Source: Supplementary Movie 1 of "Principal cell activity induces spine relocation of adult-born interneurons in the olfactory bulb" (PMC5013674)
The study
The authors inject a GFP-encoding lentivirus into the rostral migratory stream of adult mice to label newly generated neurons, then use two-photon time-lapse imaging, in living mice and in acute slices, to follow the dendrites and dendritic spines of adult-born granule cells. These cells form reciprocal dendro-dendritic synapses with mitral cells, the principal cells of the bulb.

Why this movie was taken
It is part of the basic description of these cells over short time intervals. It shows part of a GFP-labelled granule cell 70 days after virus injection, imaged in an anaesthetised mouse through a cranial window over the olfactory bulb. In vivo stacks were taken in the external plexiform layer (2 µm steps), one every 5 min, and analysed as maximum projections. Single greyscale panel; white is GFP, which labels the cell and is not an activity sensor. Printed clock 0 to 145 min, 30 frames; scale bar 2 µm.

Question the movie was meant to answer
What, if anything, changes in the dendrite and spines of a mature adult-born granule cell over a couple of hours, and on what time scale?

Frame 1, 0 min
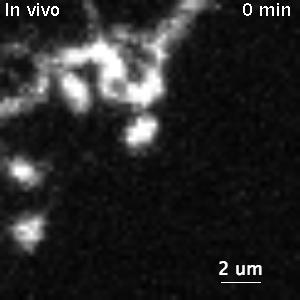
An adult-born granule cell has placed a winding stretch of dendrite and several large spines in the external plexiform layer, where mitral cells spread their lateral dendrites. Granule cells have no axon, so these spines handle both input and output: in earlier work, glutamate from a mitral dendrite excites the spine, which releases GABA back onto it. Each spine head is therefore a small inhibitory unit, and where it sits decides which mitral cell it can serve. At 70 days the cell should be past its main period of growth and synapse formation, so the test is whether its spines stay put or still remodel within minutes.

At the start, the dendrite follows a tight bend, and below it a rounded head about 1.5 µm across hangs on a faint, narrow neck, as expected of a mature granule cell spine. Other compact heads lie beside and below the dendrite with no clear connection; their necks are probably too thin to resolve, or they belong to other branches. GFP fills the cytoplasm, so it reports shape and approximate volume, not synaptic activity. The mitral partners are unlabelled and lie unseen in the dark neuropil, so contact cannot be judged. One frame cannot show whether any spine is moving.

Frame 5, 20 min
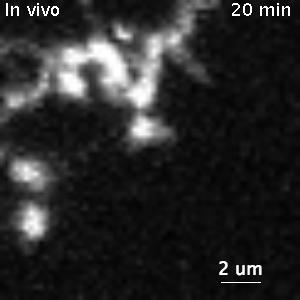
The mature granule cell keeps its dendrite in place while its spines and fine processes change shape within minutes. The pendant spine stays on the same neck, but its head goes from oblong to compact and then, between 15 and 20 min, pushes out a faint lobe about 1 µm long to one side. Over the same period the nearby dendrite extends a thin process, from a short stub at 15 min to about 2.5 µm at 20 min. Such speed suggests local actin polymerization pushing the membrane outward, since building a new dendritic branch usually takes longer. These extensions may be sampling the neuropil for mitral dendrites, though no partner is labelled. With 2 µm steps, a process tilting into a sampled plane could also look new, so its persistence matters.

The head beside the dendrite, earlier called unconnected, now appears to join it at one end, so it is probably one of its spines.

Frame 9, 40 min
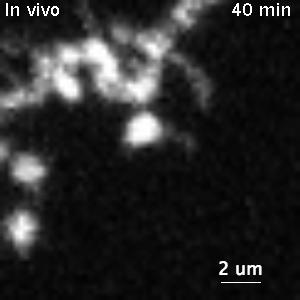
The pendant spine has sent a thin, filopodium-like protrusion out of its head, so a mature granule cell spine can probe the neuropil without moving its base. The head's side lobe nearly vanishes at 25 min and returns as a blunt bulge at 30 min. By 35 min it has become a faint strand reaching nearly 2 µm beyond the head, and it holds that length at 40 min. Repeated extension and withdrawal fits competing actin assembly and disassembly in a sparse filament bundle. The head then rounds up and brightens, perhaps gaining volume, though a better-centred focal plane could do the same.

The dendrite's own process behaves similarly: it drops to a stub at 25 min, reappears by 30 min at about 2.5 µm, then lengthens through about 3 µm to a curved strand of 3.5-4 µm by 40 min. Growth over successive frames makes real extension more likely, although the brief loss could be the strand leaving the sampled planes. The parent dendrite keeps its course, so remodelling stays local. Whether glutamate from a nearby mitral dendrite steers either protrusion cannot be seen here.

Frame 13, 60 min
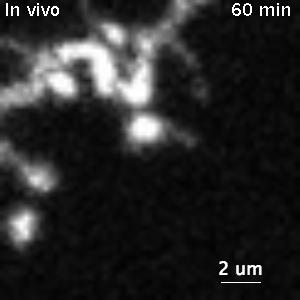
The granule cell now maintains two long probes at once, one from the pendant spine and one from the dendrite, and their tips come to lie close together. The spine's finger has persisted since 35 min at about 2 µm, and by 60 min it is more continuous. Its actin is probably being renewed about as fast as it is dismantled, or its tip is holding onto something unlabelled. The dendrite's process passes 4 µm by 45-50 min, curling until its end is faint beside the finger's tip. It turns patchy at 55 min and can be followed for about 3.6 µm at 60 min. Partial withdrawal of the tip could explain this, but so could a thin tip tilting between planes. Two probes from one cell may be exploring the same patch of neuropil, though nothing shows that they touch.

The spine below the dendrite also moves: at 45 min its head stretches, and by 50 min it has settled about 0.7 µm from its 40-min position while the head beneath it barely shifts. A stalk now links it to a process on its far side, so this head, earlier left unassigned, is attached there. Lengthening of its neck could relocate the head without moving the branch.

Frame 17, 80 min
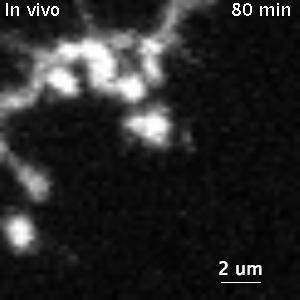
The granule cell withdraws its dendritic probe abruptly and then starts to shift the pendant spine's head, while its main branches stay in place. At 65 min the process still arcs about 3.5 µm, with faint patches continuing beyond it toward the tip of the spine's finger. By 70 min only about 1.5-2 µm remains, then a faint stub. Loss of half its length within 5 min fits actin disassembly and rearward pulling without a stabilizing contact.

At 80 min the pendant head turns from rounded to wedge-shaped. Its bright core moves about 0.4 µm toward the side bearing the finger, and its leading edge advances, while the edge facing away stays where it was. The pointed end is therefore better read as a tail left behind than as a new lobe: cytoplasm seems to be flowing forward within the spine. The finger meanwhile thins until only a faint distal fragment shows; its shaft is probably too thin or between planes, so full retraction isn't established. The lower stalked spine also sends out a very faint filament at 65 min, nearly 3 µm long and aimed toward the pendant spine; it shortens by 70 min and is gone by 75 min, suggesting several spines probe briefly and independently.

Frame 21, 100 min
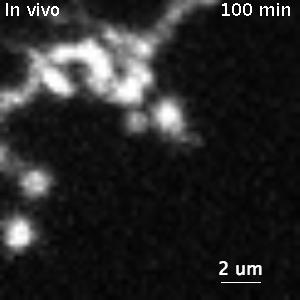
The granule cell carries the bulk of its pendant spine away from the head's old site and leaves a small bead there. From 85 to 95 min the spine is stretched to about 2.3 µm: the brighter front part has advanced toward the finger's side, while the rear end stays put as a knob joined by a short bridge. The knob dims by 95 min. At 100 min it is a rounded bead under 1 µm wide, about 0.4 µm from where the head's centre had been at 60-75 min, and the main head has moved about 1 µm since 80 min, most of it in the last 5 min. Actin reorganization probably drew cytoplasm into the travelling head and thinned the bridge below resolution. True separation is unlikely. The bead may be a swelling on the neck, since a faint link to the dendrite appears beside it, but a second spine out of focus is possible.

The spine's finger is again traceable to the head from 85 min, so it probably thinned rather than fully retracted. The dendrite's own process briefly regrows to about 2 µm at 85 min, then shrinks to a stub by 90 min, suggesting repeated probing from one site. The branches hold their course throughout.

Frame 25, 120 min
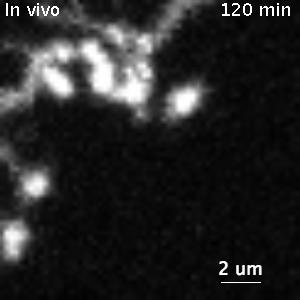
The granule cell is moving its pendant spine head to a new place while taking down the spine's longest-lasting probe. The head drifts steadily, about 1 µm in 20 min, outward from the nearly stationary dendrite, which suggests actin-driven lengthening or swinging of its neck. It now travels across the line of the finger rather than along it, so the finger is unlikely to be pulling it. The finger, traceable since 35 min, is still continuous and about 2 µm long at 105 min. It is fainter but still as long at 110 min, a short tail on the head at 115 min and gone at 120 min, so at least 75 min of persistence did not make it permanent. Its actin core probably disassembled. Meanwhile the head elongates and shows a faint point on its far side at 120 min, perhaps a new protrusion.

The bead joins the dendrite at 105 min, fades into a faint bridge toward the head at 110 min, then shortens to a dendritic stub. This favours a neck swelling whose cytoplasm was redistributed, although no neck is clearly resolved at 115-120 min. The stalked spine stays in place, so the movement belongs to this one spine and not to the surrounding tissue.

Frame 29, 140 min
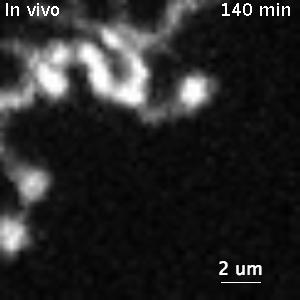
The granule cell keeps its pendant spine attached to the dendrite while carrying the head still farther out, so this is relocation rather than detachment. The head moves another 0.7 µm or so relative to the bend, most of it by 130 min, so it is slowing. A neck unresolved at 120 min appears as a very faint V at 125 min. It is clearer at 130 min, with the head drawn into a teardrop toward it, and by 140 min it is a curved bridge about 2.5 µm long. It leaves the dendrite where the stub was, which strengthens the view that the earlier bead was a neck swelling. Probably actin remodelling lengthens the neck and cytoplasm flows into it, though a shift into focus could also reveal it.

The head probes again from its far side: a faint protrusion reaches about 1 µm at 130 min, is nearly lost at 135 min, and is a small dim lobe at 140 min. At 140 min a short stub, about 1 µm, also reappears where the dendrite's process used to leave the branch. The lower stalked spine stays attached; its dimming may be only a focus change. The dendrite keeps its course.

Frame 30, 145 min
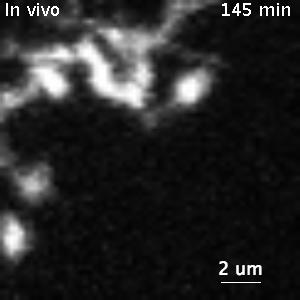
The granule cell ends the movie still reshaping its pendant spine, but the head has stopped moving outward. It stays within about 0.2 µm of its last position, too little to call a return. The small lobe on its far side gives way to a broader, dimmer shoulder that stretches the head to roughly 2 µm, perhaps as a branched actin network pushes membrane and cytoplasm outward. The neck thins to a faint V yet still leads back toward the dendrite, supporting relocation on an intact stalk. A very faint strand now runs about 3 µm from the upper branch past the head. It leaves the site of the dendrite's earlier process, where only a stub showed 5 min before, so this is probably a renewed filopodium from the same place. It passes close to the shoulder, so overlap in projection may account for part of the head's stretched outline. The lower spines and part of the bend change in brightness or outline together, so slight movement in depth may contribute.

Over 145 min, this mature cell keeps its branches while its spine heads and filopodia remodel within minutes and one head relocates over tens of minutes. Whether this changes its mitral partners remains unseen.

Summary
Granule cell spines are small reciprocal units. In other work, a mitral dendrite excites the spine and the spine inhibits it in return (PMC7704106), so head position limits which mitral cells it can serve. Over 145 min this 70-day-old cell kept its branches but reworked its spines. The dendrite sent out a process that reached 4 µm or more by 45-50 min, lost half its length between 65 and 70 min, and apart from a brief regrowth was a stub by 90 min; a new strand of about 3 µm left the same site at 145 min. The pendant spine carried a finger about 2 µm long from about 35 min, which disappeared between 110 and 120 min. Its head began to shift at 80 min, leaving first a tail and then a bead at its old site. It travelled about 3 µm between 75 and 130 min, roughly 0.05 µm per min, then nearly stopped. By 140 min it lay on a visible neck about 2.5 µm long; its net shift from the dendritic bend was 3.5-4 µm. A second, stalked spine shifted about 0.7 µm between 40 and 50 min. Local actin remodelling probably drives these changes, but actin was not labelled.

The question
The branches stay essentially in place while spine shape and filopodia change within one or two 5-min intervals, and a spine head relocates over tens of minutes. The 15-20 and 35-50 min frames show protrusion, 65-70 and 110-120 min show withdrawal, and 80-130 min show relocation, with the neck visible at 125-145 min. Both time scales fit other reports: spine-head filopodia of these cells come and go within minutes, and spine relocation is described as specific to mature adult-born granule cells (PMC10998910). The movie answers clearly that this mature cell remains structurally dynamic, but only partly how relocation happens. The neck is unresolved at 115-120 min, so the possibility that a second spine came into focus is unlikely but not excluded; the continuous track of the head from 75 min argues against it. One stretch of one cell cannot give rates, and partners and synaptic function are unseen.

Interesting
The pendant head ends within about 0.5 µm of where the dendrite's separate process arced at 40 min, allowing for slight drift. Early probing might mark a favourable site that a spine later occupies. Confidence is low, because depth is lost in projection and this happened once; the head's own finger pointed the same way only at first, and after 100 min the head moved across its line. Test: label mitral dendrites, track many events in three dimensions, and compare with randomized positions.

The head leaves a bead within about 0.4 µm of its old centre, and the bead later becomes a stub where the neck emerges. In the study's slice movie of another spine, the travelling head likewise extends a filopodium, leaves a bead near its old site and ends on a lengthened neck. Relocation may therefore proceed by moving cytoplasm and actin forward and turning the remnant into neck. Confidence is moderate for the sequence, low for the mechanism. Test: image actin and a postsynaptic marker with finer depth steps, then perturb actin locally.

Neighbouring spines behave differently: the one beside the dendrite stays near its site while the pendant one travels. Mobility may reflect local partner activity or adhesion rather than cell age. Confidence is moderate for the difference, low for the cause. Test: uncage glutamate beside single spines, or silence mitral cells, and compare mobility.

